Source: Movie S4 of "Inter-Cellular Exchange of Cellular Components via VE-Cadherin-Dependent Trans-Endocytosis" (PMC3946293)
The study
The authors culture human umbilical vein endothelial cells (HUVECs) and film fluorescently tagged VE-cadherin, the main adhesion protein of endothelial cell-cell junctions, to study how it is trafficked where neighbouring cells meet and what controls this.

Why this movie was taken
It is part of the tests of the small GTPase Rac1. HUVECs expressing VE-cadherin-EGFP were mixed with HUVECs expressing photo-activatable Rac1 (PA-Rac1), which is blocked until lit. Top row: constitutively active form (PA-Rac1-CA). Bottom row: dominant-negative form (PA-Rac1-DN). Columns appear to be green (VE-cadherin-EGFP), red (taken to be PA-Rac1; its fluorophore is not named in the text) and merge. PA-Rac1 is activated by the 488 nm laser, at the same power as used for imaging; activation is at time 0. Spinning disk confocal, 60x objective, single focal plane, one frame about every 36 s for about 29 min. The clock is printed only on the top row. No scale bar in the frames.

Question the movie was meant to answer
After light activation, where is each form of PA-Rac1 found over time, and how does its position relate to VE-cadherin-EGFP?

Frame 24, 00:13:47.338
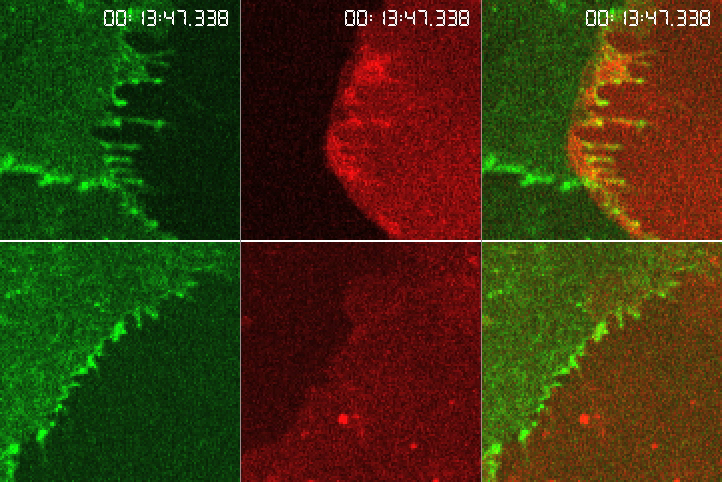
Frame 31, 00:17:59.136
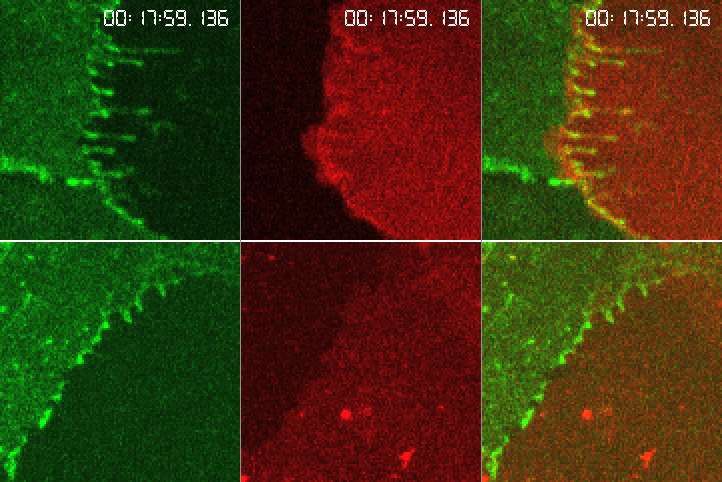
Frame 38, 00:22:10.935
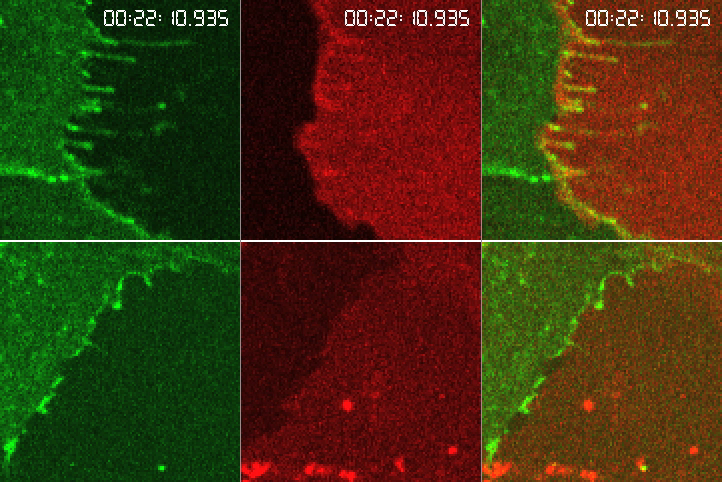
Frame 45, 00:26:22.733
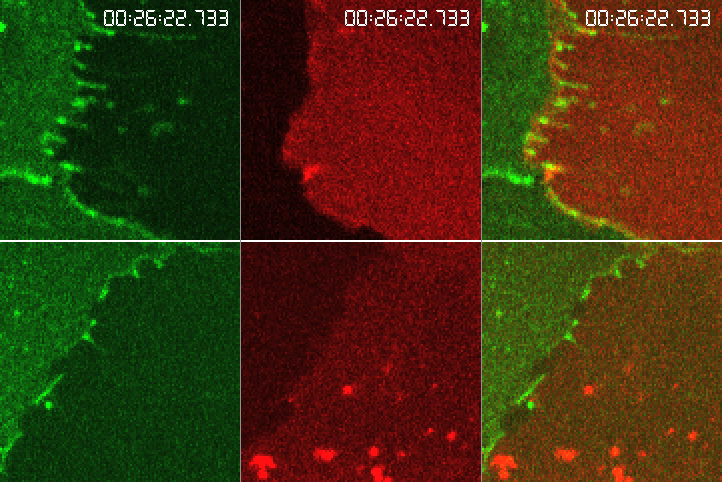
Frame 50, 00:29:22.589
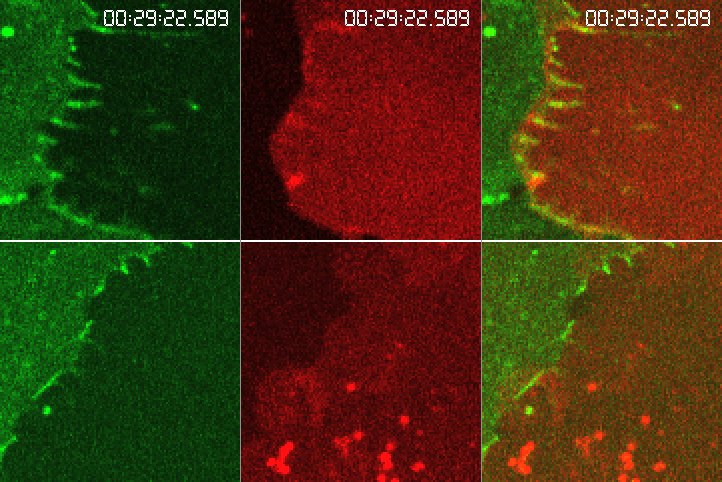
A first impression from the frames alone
Two VE-cadherin fragments from the same finger behave differently: one compact piece travels inward, the other stays put. Frames: the side piece splits off at 15-16 min, and the fingertip is an isolated punctum by about 22 min. The tip then drifts deeper into the PA-Rac1 cell at a nearly constant pace and in a nearly straight line. The side piece stays at almost the same place as a dim, elongated arc, and a faint spot further down also hardly moves from about 20 min. The notes group these pieces as likely trans-endocytosis. Inference: the moving tip is probably coupled to the receiving cell (an internalised double-membrane vesicle, or a surface fragment riding rearward actin flow). The static pieces could be remnants stuck to the substrate or surface as the neighbour withdrew. Smooth drift fits flow better than stop-and-go motor transport, though 36 s sampling could hide jumps. One retracting finger may thus have two outcomes.

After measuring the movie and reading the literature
One cadherin finger breaks; its pieces move differently
In one filmed cell pair, an adhesion finger of a blood-vessel cell broke apart inside its neighbour's outline: a bright spot moved steadily inward while a dimmer hook-shaped piece from the same fingertip stayed almost where it was left.

What cannot be tested comes first: one focal plane, no actin, substrate or surface label, and one finger. The only comparable movie, S2, shows no second case; all six beads followed there moved, at 1.7-3.2 px/min.

Within those limits the observation is real. In the active-Rac1 pair, a long VE-cadherin finger of the green cell lies within the red cell's outline. Between 22 and 29 min a compact punctum moves 33 px (about 3.9 µm) deeper at 4.8 px/min. An arc-shaped fragment nearby creeps at 0.6 px/min, and a lower spot at -0.2 px/min. Kymographs show upright lines beside a slanted one. Fast and near-static objects in the same frames exclude stage drift, and the focus jump at frames 20-21 precedes the split.

The history differs from the first reading. Until frame 24 the finger ended in one bulb. The bulb forked, the attached finger shortened by about 12-18 px, and the arc stayed where the bulb had been. So the arc is the left-behind old end and the mover is the finger's new end. It moved inward while still tethered by a faint thread, which reached background only by about 25 min. Near frame 46 it met a faint inner spot, gained about 40% signal and turned. A punctum near the next finger moved outward before stopping, so neither one uniform flow nor a general inward pull fits.

The simplest reading is the paper's own: the receiver pulls the finger in by actomyosin, and later work describes such fingers as double-membrane tubes engulfed by the follower, with dynamin-2 at scission. The arc is most simply membrane left stuck to something that does not move with either cell: both cell edges shift by tens of px and it is not carried along. What holds it, and whether either piece is internalised, is inferred. Rearward flow for the tip is not excluded. Rac1 dependence is untested, because the dominant-negative row has no comparable finger.

Fig 6C shows this finger at 10 and 15 min and stops before separation. The text read does not mention a stationary remnant. Hayer and colleagues' engulfed-finger paper could not be opened, so absence in print is uncertain. What is left as new is a description of one event (1 of 1 finger here, 0 of 4 other movies): a well-measured but modest detail of a known process.

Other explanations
1. Both pieces inside or wrapped by the receiver, the arc held by a static cortex or organelle (about 20%). For: no red deficit at the arc (mean about +1 count over 23 frames, values), as expected in receiver cytoplasm, though material beneath or above a cell would look the same in one plane.
2. Tip is a surface fragment on rearward actin flow, arc a substrate remnant (about 20%). For: smooth drift of about 0.6 µm/min. Against one uniform flow: the tip overtook a faint inner spot, its speed changed, and another punctum moved outward. Not excluded; actin was not labelled.
3. The arc is an ordinary retraction-fibre or migrasome-like deposit of the donor (a version of the best reading). For: dim curved strands well inside the receiver are visible from frame 22, so faint material of unknown owner extends there.
4. Stage drift, focus, or two unrelated overlapping objects (about 5%). Drift is excluded by the simultaneous tracks; the focus jump precedes the fork; continuity from the bulb is visible in frames 22-30. At the fork a chance overlap in a single plane cannot be wholly excluded.

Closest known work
PMC3946293 (source, opened): nearest. Same: finger-derived puncta pulled into the neighbour. Left as new: only the description of one finger leaving a near-static piece beside the moving one.
PMC13404086 (opened, passages): endothelial asymmetric junctions are double-membrane tubes of the leader engulfed by the follower; dynamin-2 and SNX9 at the mid region at scission. Same: an engulfed finger severed partway. Differs: no two-fate comparison in the passages read.
PMC4947187 (opened, passages): focal junctions move under unbalanced pulling; pacsin2 inhibits internalisation from trailing ends. Related, not the same event.
PMC8110786 (opened, passages): PACSIN2/EHD4 trafficking; no fragment fates in the passages read.
PMC6159904 (Hayer 2016, engulfed cadherin fingers): tried, not in the open collection; unread, could contain this.
PMC11473597, PMC7617726 (migrasome reviews; only search openings read): retraction-fibre vesicles are left behind and can be taken up by recipients; a known class for a static remnant.

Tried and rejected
Automatic linking tracker in S1, S2, S5: swapped spots among crowded puncta, so seeded tracks were used in S1 and S2. Threshold finger-end detection failed in frames 27, 31 and 33-36, replaced by line profiles. S1 dim-speck tracks jumped and are not evidence. Upper-finger end tracking failed in frames 44 and 50. Two green-front values (frames 24 and 36, x 160 and 158) caught the finger instead of the front and are not used. Red signal: tip averages about +12 counts in frames 32-42 and about 0 in frames 43-50, arc about +1 (my averages of a check values). This corrects my first draft, which said there was no red excess. It could mean PA-Rac1 or extra receiver membrane around the tethered tip, but it was noticed afterwards, is noisy frame to frame and has no control position, so no claim is made.

